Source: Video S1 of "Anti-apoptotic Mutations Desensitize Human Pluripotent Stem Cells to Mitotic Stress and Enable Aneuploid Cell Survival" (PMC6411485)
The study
The authors film cell division in cultured human pluripotent stem cells, disturb mitosis with drugs, and test how changes in apoptosis genes affect what happens to the cells.

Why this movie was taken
It is part of the basic description of chromosome behaviour in these cells without drug treatment. The cells are ESI-035 human embryonic stem cells, karyotypically normal, expressing histone H2B-mCherry (red), which labels chromatin, so nuclei and chromosomes are seen but not cell outlines or the spindle. For this line the paper gives a Nikon TiE inverted fluorescence microscope with a 100x oil objective and an sCMOS camera. Single panel, single channel. No clock or scale bar is visible in the first and last frames; the frame interval and pixel size are not stated in the text available.

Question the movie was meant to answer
How do the chromosomes of an untreated human pluripotent stem cell behave over time during division?

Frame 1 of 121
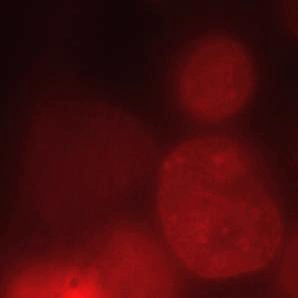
These human embryonic stem cells carry H2B-mCherry built into their nucleosomes, so the marker follows DNA packing. Between divisions chromatin is spread through the nucleus. As a cell enters mitosis, CDK1 and the condensins compact it into separate chromosomes, the envelope breaks down, and an unlabelled spindle captures kinetochores and aligns the chromosomes. The checkpoint delays sister separation until they are attached. Pluripotent stem cells divide rapidly, with a short G1, and in other work often missegregate chromosomes, so the undrugged sequence filmed here is the reference for judging how they handle disturbed mitosis.

At the start every nucleus that can be judged looks interphase. The large oval nucleus in focus has a smooth, intact-looking border and chromatin filling it, with small dense foci, probably heterochromatin, and darker patches that may be nucleoli. No condensed threads or metaphase plate are visible. Its size would fit a cell that has replicated its DNA and is in G2, but size alone cannot prove this, and very early prophase remains possible. The smaller round nucleus beside it also has diffuse chromatin. The other neighbours, including the brightest, lie out of focus, as expected in a piled-up colony, so their brightness says little about condensation.

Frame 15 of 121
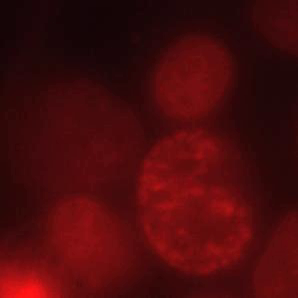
The large nucleus has entered prophase, which supports the earlier reading that it was in late G2 with replicated DNA. Its chromatin changes gradually from nearly even to granular, then to short, thick strands separated by darker nucleoplasm. This is what condensin-driven compaction under rising CDK1 activity would produce: H2B-mCherry is gathered into chromosomes rather than newly made. The round neighbour stays diffuse throughout, so a general focus or brightness shift is unlikely to explain the change.

Many strands lie along the nuclear edge, leaving a large interior region poor in chromatin. From about frame 8 a curved line of chromatin also crosses the nucleus and borders that region. Prophase chromosomes in other cells often stay tethered to the envelope, so this line is probably a fold of the envelope carrying chromosomes into the interior; the cleared region could also hold a nucleolus not yet dispersed. The side lobe leaves the sharp outline at frame 7, and a blurred shoulder shows beside the nucleus in the following frames, so part of the nucleus has probably turned out of focus rather than been lost. By frame 15 the outline is a broad oval, dented on the side where the fold lies. It is still closed and smooth, so the envelope is probably intact and the spindle has not yet gathered the chromosomes.

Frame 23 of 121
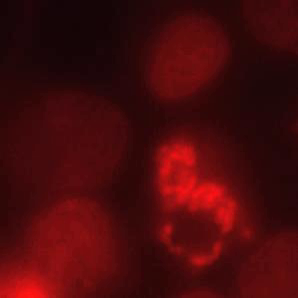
The cell passes from late prophase into prometaphase. Its chromosomes first shorten into discrete dots and rods lining the nuclear edge, leaving the interior nearly empty, so most are probably still tethered to the envelope. That wide clearing makes a single persisting nucleolus less likely. The fold on one side meanwhile deepens into a wide cleft. In other cells, dynein and centrosomal microtubules indent the envelope this way before it tears, though neither is labelled here.

Between frames 20 and 22 the nuclear outline abruptly breaks up and shrinks, and by frame 23 the area spanned by the chromosomes is about 40% smaller than at frame 19. This speed, after gradual condensation, fits envelope breakdown. Microtubules capturing kinetochores could draw the chromosomes in, but in some human cell lines an actomyosin network on the envelope remnants also pushes peripheral chromosomes inward just after breakdown (PMC13258745); H2B cannot tell these apart. The brightness probably reflects crowding of compact chromosomes rather than new histone. An arc of chromosomes still surrounds a chromatin-free space, perhaps the forming spindle or remaining nuclear interior, and a small piece lies apart, probably a chromosome not yet gathered. No metaphase plate has formed.

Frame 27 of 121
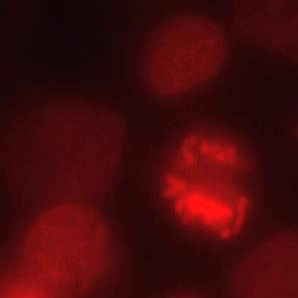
The cell is in prometaphase, and its chromosomes are gathering around the spindle. The arc from the last note thins, leaves one faint piece at frame 25, then is no longer seen separately by frame 26, as the main mass becomes a dense, slanted bar. The arc's chromosomes have probably been drawn into it. Rod-shaped chromosomes still project from the bar's ends.

A second, much fainter group trails from one end of the bar at frame 25 and lies across the opposite side of the cell by frame 27, with a nearly chromosome-free space between. This is unlikely to be anaphase, because no complete plate came first and the groups are very unequal. One reading is a ring of chromosomes around the spindle cut by a thin focal plane, so that its two sides look like separate groups: other human cells pass through an equatorial ring with laterally attached kinetochores before biorientation (PMC5832872). Alternatively, the faint group may be chromosomes near one pole, drawn there by dynein and still waiting for CENP-E to carry them to the equator. Either way, incomplete attachment would be expected to keep the checkpoint active.

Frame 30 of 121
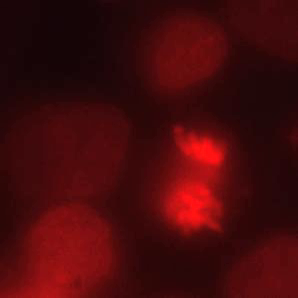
The cell remains in prometaphase, although its two chromosome masses now face each other in a way that imitates anaphase. By frames 28 and 29 they are roughly parallel bars with a chromosome-poor space between, and their ends bend away from each other. But they do not move apart: the distance between them stays almost constant from frame 27 to 30, whereas separating sisters would be pulled farther with every frame. The two are also still unequal, and no complete plate preceded them, so cohesin cleavage is unlikely.

The fainter group instead brightens and sharpens up to frame 29, as more of its chromosomes enter the focal plane. Two sides of a chromosome ring around the spindle would look like this, the clear space being the spindle interior. Two groups waiting at opposite poles are less easily ruled out. By frame 30 the lower mass is rounder and looser, with arms projecting from it, and the gap between the masses is less empty. The spindle is probably tilting while kinetochores rearrange on their microtubules. With alignment incomplete, the checkpoint is expected to remain active.

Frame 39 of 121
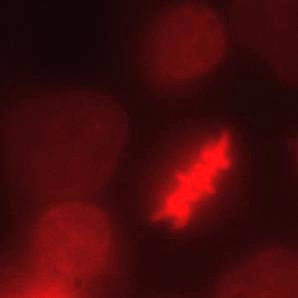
The cell has aligned its chromosomes into a metaphase plate. The two masses bridge at frame 31, form a continuous column by frame 33, and end up as opposite parts of one plate; sister sets in anaphase would not rejoin. The gap between them therefore lay roughly within the plate, not along the spindle axis, which supports two sides of a prometaphase ring, an arrangement described in other human cells (PMC5832872), cut by the focal plane.

At frame 35 arms still splay from both ends; by frames 36 and 37 the bar is tighter, as expected when kinetochores biorient and their microtubules balance. Short arms still project, so small alignment errors could be hidden. Between frames 38 and 39 the whole plate turns by nearly 20 degrees while its neighbours barely turn, suggesting spindle rotation, perhaps by cortical dynein pulling on astral microtubules. Sisters remain together, so the checkpoint may still be active.

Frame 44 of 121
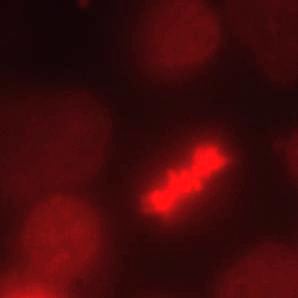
The cell stays in metaphase while its spindle turns in uneven swings, so alignment persists without sister separation. The plate swings back by about 12 degrees between frames 39 and 40, regains most of that by frame 41, holds until frame 43, then turns by about 17 degrees in one frame. The net result is that it lies some 10 degrees farther in the direction of the turn that began at frame 39. The neighbours drift slightly but do not turn with it. This suggests a spindle pulled from more than one side, probably by cortical dynein on astral microtubules, with one direction gaining overall, although the whole rounded cell could also be turning.

The chromosomes within the plate are still moving. A forked pair of arms at one end shortens after frame 41, a thin arm sticks out from the other end at frame 43, and by frame 44 the plate is somewhat shorter and its ends blunter. Peripheral chromosomes are probably shifting as their kinetochore microtubules grow and shrink, though tilt can hide arms. The notches at frames 40, 43 and 44 cut across the plate, not along it, so they are not anaphase onset. Whether the checkpoint is still active or already satisfied cannot be seen.

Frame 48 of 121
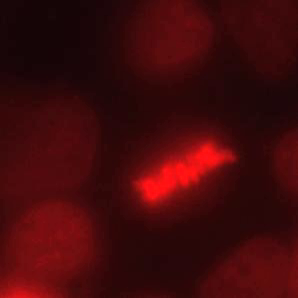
The cell remains in metaphase, its plate still held together while the spindle keeps turning in the same overall direction. The plate swings back by only about 4 degrees at frames 45 and 47, and turns on by 7 to 13 degrees at frames 46 and 48, while the neighbours only drift. By frame 48 it has rotated roughly 40 degrees since frame 38, so the movement is a stepwise rotation with small reversals rather than rocking about a fixed axis. Cortical dynein pulling more strongly on one side could do this; rotation of the whole rounded cell remains possible. In Xenopus embryonic epithelium, metaphase spindles also turn slowly before anaphase, until they lie along the cell's long axis (PMC5839792), but cell shape is not visible here.

Arms at one end of the plate also change: a forked pair splays out at frame 46, and a single tapered projection remains at frame 48. These are probably flexible arms of peripheral chromosomes lying outside the spindle, so they need not mean misalignment. The plate's length rises at frame 45 and falls again without a trend, as projecting arms or tilt would cause. Its edges look more even at frame 48, but no cleft runs along its length, so sister separation is not yet visible.

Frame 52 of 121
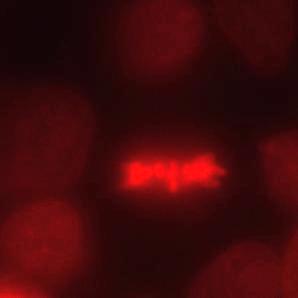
The cell is still in metaphase, and its spindle keeps turning the same way, now without reversals: the plate swings nearly 30 degrees from frame 48 to 52, about 7 degrees per frame at first. The neighbours share a small sideways drift but do not turn. A sustained turn suggests that cortical pulling, probably by dynein on astral microtubules, favours one direction, perhaps set by cell shape or neighbour contacts. Rotation of the whole rounded cell would look the same.

The chromosomes stay aligned during the turn, though individual ones become easier to see. A rod in the middle of the plate lies across it and projects from one face by frames 51 and 52, with narrow gaps on either side. It is probably a chromosome with its arms along the spindle axis, possibly shifting as its kinetochore microtubules grow and shrink; a small focus change could also expose it. At one end, the single projection splays into several arms. No cleft runs along the plate, so the sisters have not visibly separated.

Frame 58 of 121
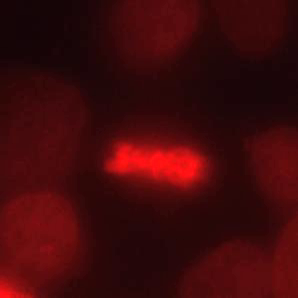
The cell is still in metaphase, and its middle chromosomes are now better packed into the plate. The rod lying across the plate is still distinct at frame 53, shrinks to a faint stub by frame 54 and is no longer separate by frame 55, while the gaps beside it fill in. That chromosome has probably been drawn back by its kinetochore microtubules and chromokinesin forces on its arms, although a small focus change could also hide it. At the plate ends, the projecting arms also change from frame to frame, and both ends are blunter by frame 58.

The spindle turns by another 15 degrees or so up to frame 57, mostly after a pause at frames 52 to 54, then swings back by about half of that at frame 58. Since frame 38 the plate has turned through more than 80 degrees at its farthest. At frame 58 it also shifts bodily toward one spindle pole by about a tenth of its length while the neighbours hardly move. The plate looks slightly broader, which could be tilt or chromosome movement. No cleft runs along it, so sister separation is not visible.

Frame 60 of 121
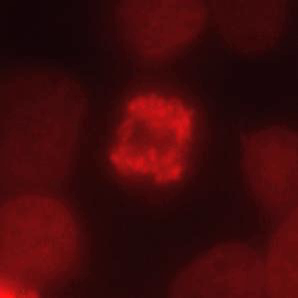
The cell has probably entered anaphase, its sisters being pulled apart along an axis across the former plate. At frame 59 the plate broadens along nearly its whole length without a clear cleft. By frame 60 two similar, roughly parallel bands of chromosomes border a chromatin-poor space, still joined along both sides. This would fit APC/C-Cdc20 releasing separase to cut cohesin, after which shortening kinetochore fibres draw centromeres poleward and long arms trail behind. The strands along the sides and the arm pointing inward from the lower band could be such arms; they are not proof of bridges.

The whole chromosome figure also shifts along the spindle axis, by about a quarter of the plate's length between frames 58 and 60, while neighbouring nuclei stay nearly still. The spindle has probably been pulled toward one side of the cell just as separation begins. In Xenopus embryonic epithelium, anaphase onset coincides with the poles making contact with the cortex (PMC5839792), but no pole or cortex is labelled here.

The main alternative is that the spindle tipped, showing a still intact plate face-on as a ring. The closed outline, lower brightness and missing cleft fit that. The shortening of the plate as it broadens favours anaphase, as simple tipping about its length should preserve that length.

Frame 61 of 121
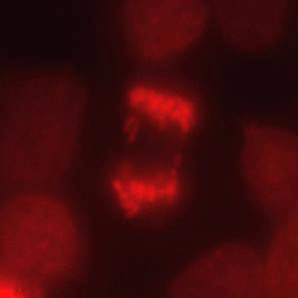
The cell is in anaphase, which settles the doubt in my last note: the side connections have mostly cleared, and two similar-sized chromosome sets now face each other across a wide gap. A face-on ring would not open this way, so sister cohesion has been lost, presumably through separase. Within one frame the distance between the sets grows by about three quarters, far faster than the changes during metaphase. The lower set moves three to four times as far as the upper one. The point midway between them therefore moves back toward the place the spindle had just left, so the spindle is probably re-centring as it lengthens. Kinetochore-fibre shortening and pole separation cannot be told apart without labelled poles.

Some chromatin trails. A faint, folded strand hangs below one end of the upper set, almost detached from it, and a thin strand rises from the opposite end of the lower set, most of the way across the gap. These are probably long arms following their centromeres, but a lagging chromosome or a fine bridge remains possible. No strand can be followed all the way from one set to the other.

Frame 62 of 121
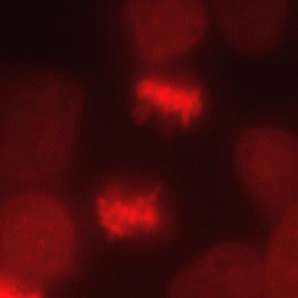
The cell continues a fast anaphase, and the trailing chromatin is catching up with its own sets. The distance between sets grows by nearly another half, the same absolute step as before, so separation has not yet slowed. Kinetochore fibres are probably still shortening, while the spindle may also be elongating as antiparallel microtubules slide and cortical dynein pulls the poles. Without labelled poles, their shares remain unknown. The lower set again travels about twice as far as the upper one, so the midpoint continues its return toward the former plate position. The line joining the sets tilts further, so the spindle is probably still turning slightly.

The folded strand that looked almost detached is now a shorter, blurred lobe beside the upper set, and the lower set's thin strand has shrunk to a small spike. This favours long arms following their centromeres over a lagging chromosome or bridge. A stub still points inward from the upper set's other end, probably another arm. The midzone looks clear, although thin or out-of-focus chromatin could escape detection.

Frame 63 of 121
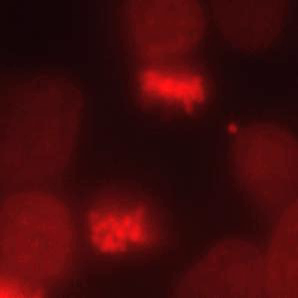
The cell is still in anaphase but its chromosomes are beginning to slow: the sets move apart by about a fifth less than in the previous interval, adding a quarter to their separation. Their centre-to-centre distance is now more than twice the length of either set, so spindle elongation, with antiparallel microtubules sliding and dynein pulling the poles, probably contributes an increasing share. The lower set again moves farther, and the axis tilts slightly more.

The folded lobe beside the upper set has almost gone, supporting a trailing arm rather than a lagging chromosome. A stub remains on that set and a short spike on the lower one, both still attached. The lower set is narrower and mottled, with small dark gaps between chromosomes, probably because it is tilting; decondensation seems unlikely this early.

A small round chromatin-positive body appears abruptly beside a neighbour's nucleus, well off the division axis. It is probably a fragment or micronucleus that moved into focus, though its origin is unknown.

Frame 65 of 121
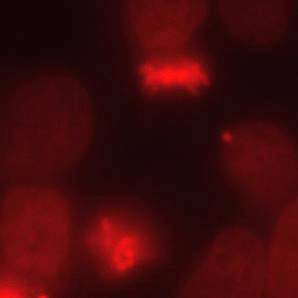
The cell is in late anaphase and its chromosome movement is slowing: separation grows by only about half of the previous interval's amount up to frame 64, then less by frame 65. Kinetochore fibres have probably done most of their shortening, leaving slower spindle elongation to finish.

The sets also reorient separately. The upper one levels out and its last stub shrinks into the mass, again as expected of a trailing arm. The lower one turns into a slanted, partly blurred mass, with a small loop around a darker centre at frame 65. It is probably tipping as its pole moves, exposing chromosomes arranged around the spindle axis; there is no clear decondensation, and the midzone still looks empty.

Nuclei on both sides shift toward the gap between the sets. Neighbours may be filling space as a cleavage furrow narrows the cell, but no membrane is labelled. The small body moves with the adjacent nucleus, supporting an origin outside this division.

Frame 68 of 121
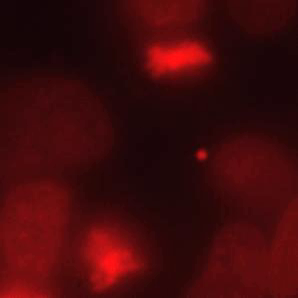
The cell is in late anaphase, its spindle probably elongating through antiparallel microtubule sliding and dynein pulling on the poles. Separation grows by nearly a fifth over three frames, in steps of about the same size as the last one. The movement has therefore settled to a slow, steady rate, about a quarter of the early anaphase speed, rather than stalling. This fits a fast phase dominated by kinetochore-fibre shortening giving way to spindle elongation alone. Both sets now move outward about equally. Since H2B shows no poles, daughter cells moving apart could contribute.

Each set is packing more tightly. The upper one becomes slightly shorter and smoother as the arms on its inner face draw in. The lower set's loop closes and it becomes a dense, irregular mass, through compaction, tilt or both. In other cells, Ki-67 and BAF help cluster chromosomes before the envelope re-forms. Neither set visibly decondenses.

The flanking nuclei continue shifting toward the empty midzone, consistent with a furrow narrowing the cell between them. The small body moves that way faster and leaves its neighbour's nucleus behind, so it is not fixed to it as I implied. It could be in that neighbour's cytoplasm or a fragment between cells.

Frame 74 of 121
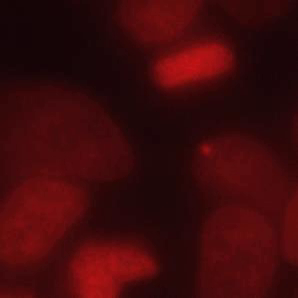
The cell has moved into telophase, and its two chromosome sets are becoming daughter nuclei. Both sets dim together, broaden and lose their ragged edges, while neighbouring nuclei keep their brightness, so bleaching is unlikely. The same H2B is spreading as chromatin loosens, probably because falling CDK1 activity lets phosphatases reverse mitotic phosphorylation. The smooth outlines, clearest from about frame 72, suggest that envelopes are re-forming and importing proteins, though no membrane is labelled.

The upper nucleus becomes a smooth rod. The lower becomes a bent mass, notched on the side away from its sister, perhaps moulded around the spindle pole. Outward movement has nearly ended: the upper nucleus drifts slightly back inward, and the lower is partly out of view. Flanking nuclei close over a third of the gap, consistent with furrowing, but completed cytokinesis cannot be seen.

The small body jitters and fades in and out of focus without steady travel, weakening my earlier suggestion of directed movement. The midzone shows no visible bridge or lagging chromosome.

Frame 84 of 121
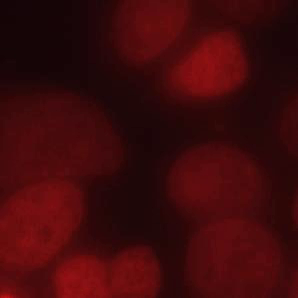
The two daughter nuclei are expanding as they pass from telophase toward early G1. The upper one widens gradually from a rod into a rounded wedge, about half again larger in area and dimmer, while neighbours stay about as bright. This supports the same H2B spreading through a larger volume as chromatin loosens. Import through newly assembled nuclear pores probably drives the swelling, though neither envelope nor pores are labelled.

The lower daughter remodels less evenly. Its outer notch fills in by about frame 77, then a cleft deepens from the sister-facing side, leaving two unequally bright lobes by frame 84. It is probably one folded nucleus, perhaps shaped when its envelope closed around chromosomes near the pole. Two separate nuclei cannot be excluded, because part lies out of view.

One flanking nucleus moves farther into the former midzone while the opposite one recedes slightly, so this looks like colony rearrangement as much as furrowing. The small body reappears briefly beside the same neighbour, suggesting it stays nearby. No chromatin visibly bridges the daughters.

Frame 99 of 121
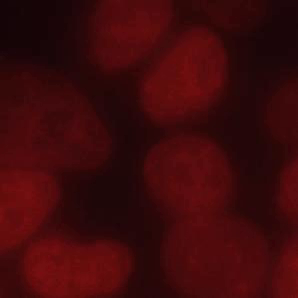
The daughter nuclei continue expanding into what is probably G1, and both now look more like interphase nuclei. The upper one grows gradually from a wedge into a smooth oval, roughly two thirds larger in area, while its H2B signal dims by about a quarter toward that of its neighbours. This fits chromatin loosening further as nuclear import swells the nucleus. Slightly darker patches appear inside it, perhaps re-forming nucleoli, though they are too faint to be sure.

The lower daughter resolves my doubt about two nuclei: its cleft becomes shallower by frame 87, and by frame 89 the lobes are broadly continuous, leaving one bean-shaped nucleus with a shallow dent by frame 99. Swelling probably smooths out the fold, although turning could contribute. Its lower edge is still partly out of view.

The nuclei drift sideways together, so this is colony or stage movement rather than separation of the daughters. The small body reappears at the same neighbour's edge at frame 91, then is lost again. No chromatin bridge is visible between the daughters.

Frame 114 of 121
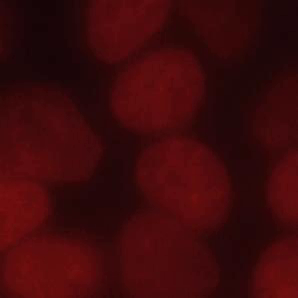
Both daughter nuclei are settling into interphase form, probably in G1, and most of their expansion now seems to be over. The upper one changes gradually from a tapered oval to a rounder one, with little further gain in area. Its H2B signal dims slightly more, to near its neighbours' level, as expected if chromatin is close to fully loosened. Small dark patches show in it, most clearly at frame 111, but come and go, so re-forming nucleoli remain a guess.

The lower daughter loses its remaining dent, mostly by frame 104, and becomes a smooth oval. This strengthens the reading of one folded nucleus opened out by swelling, though turning could help. It stays somewhat brighter than its sister, perhaps through focus or slower loosening.

The daughters move no farther apart and may draw slightly closer as nuclei around them shift by unequal amounts. This suggests cells rearranging within the colony, not only stage drift. Both nuclei persist without visible fragmentation or chromatin between them, so this division has no obvious segregation error, although small errors could be hidden.

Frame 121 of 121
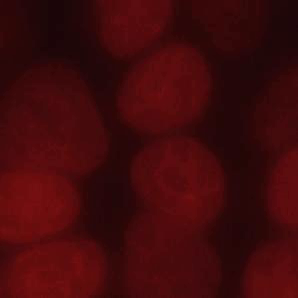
The cells are back in interphase, and the last frames show the colony rearranging rather than further chromosome behaviour. Every nucleus in view has diffuse chromatin and a smooth outline. The upper daughter keeps a nearly constant area and brightness, so its post-mitotic swelling seems complete. No nucleus condenses again, and none shows the shrinkage and fragmentation expected in apoptosis, although this follow-up is short.

The neighbour whose nucleus has moved into the former midzone increasingly shows a dark round patch with a brighter rim, faint at frame 114 and clearest at frame 121. This is probably a nucleolus, which excludes H2B, bordered by dense perinucleolar heterochromatin. A slight focus change could have revealed it. Because this cell did not divide here, the patch says nothing about nucleoli re-forming in the daughters.

A bright nucleus at the colony's side moves steadily inward, while central nuclei shift little and in differing directions. Stage drift cannot explain that; cells are probably sliding past one another.

Overall, the undrugged cell aligned its chromosomes, held them in a turning plate for about twenty frames, then separated two sets without a visible persistent bridge or laggard. Exact chromosome counts remain unknown.

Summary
Condensins probably compact replicated chromatin, an unlabelled spindle aligns it, and loss of cohesion lets sister chromosomes separate; here only H2B-mCherry is seen. Times are frame numbers, because the interval is unknown. The central embryonic stem cell began with diffuse chromatin (frame 1), condensed it into strands (by 15) while its nucleus folded, and lost its nuclear outline at 20 to 22, fitting envelope breakdown. Two chromosome groups at 27 to 30 kept a constant distance and joined at 31 to 33, so they were not anaphase sets but probably two sides of a prometaphase ring. A tight metaphase plate formed by 36 to 37, then turned through more than 80 degrees between 38 and 57 while its chromosomes stayed aligned. As anaphase began (58 to 60) the whole figure shifted along the spindle axis, then moved back while the sets separated quickly (60 to 63). Separation slowed to a steady crawl (64 to 68) and nearly stopped by about 70. By 74 both sets were smoothing and dimming, as expected when chromatin loosens and envelopes re-form. The daughter nuclei swelled until about 107 and then looked like interphase nuclei. Neither fragmented visibly.

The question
The movie answers the question clearly for the visible sequence in one cell, but only partly for pluripotent cells in general. Chromosomes condense gradually (1 to 20), gather abruptly (20 to 23), align (23 to 37), and hold as a mobile plate for about twenty frames. They then separate within a few frames (59 to 63) and decondense slowly (70 to about 107). Trailing arms at 61 to 62 rejoined their own sets, and no persistent bridge or laggard was visible. This cell is one outcome only: the study reports abnormal mitoses in over 30% of cells, and average times of 14.9 minutes in prometaphase and 9.8 ± 8.1 in metaphase. Here metaphase (about 22 frames) outlasted prometaphase (about 15), the reverse of the averages but within such wide variation. Limits remain: there is no clock, the lower daughter was partly out of view, focal blur could hide small errors, and neither chromosome counts nor checkpoint state can be read.

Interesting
1. The metaphase plate turns in one net direction by more than 80 degrees (38 to 57), with small reversals early on, then the chromosomes shift along the spindle axis by about a third of the plate's length just before and during anaphase onset (57 to 60) and partly return by 63. Neighbours do neither. In Xenopus embryonic epithelium, metaphase spindles also rotate slowly and then oscillate toward the cortex before anaphase (PMC5839792). I am confident of the movements, less so of cortical dynein as their cause, because the whole cell could rotate. Label tubulin and membrane, then disturb LGN or NuMA.

2. The lower daughter develops a deep cleft (77 to 84) that opens by about 104, while its sister stays smooth. Its envelope may have closed around chromosomes bent near a pole and been unfolded by nuclear import. Confidence is moderate, because tilt and the frame edge interfere. Film lamin B1 and an import reporter in three dimensions.

3. A round chromatin body appears at 63 beside a neighbour, off the division axis. It could be a micronucleus from an earlier missegregation or debris from a dying cell. An origin outside this division is likely; its identity is uncertain. Label membrane, lamin and centromeres, and track it in z-stacks through earlier divisions.

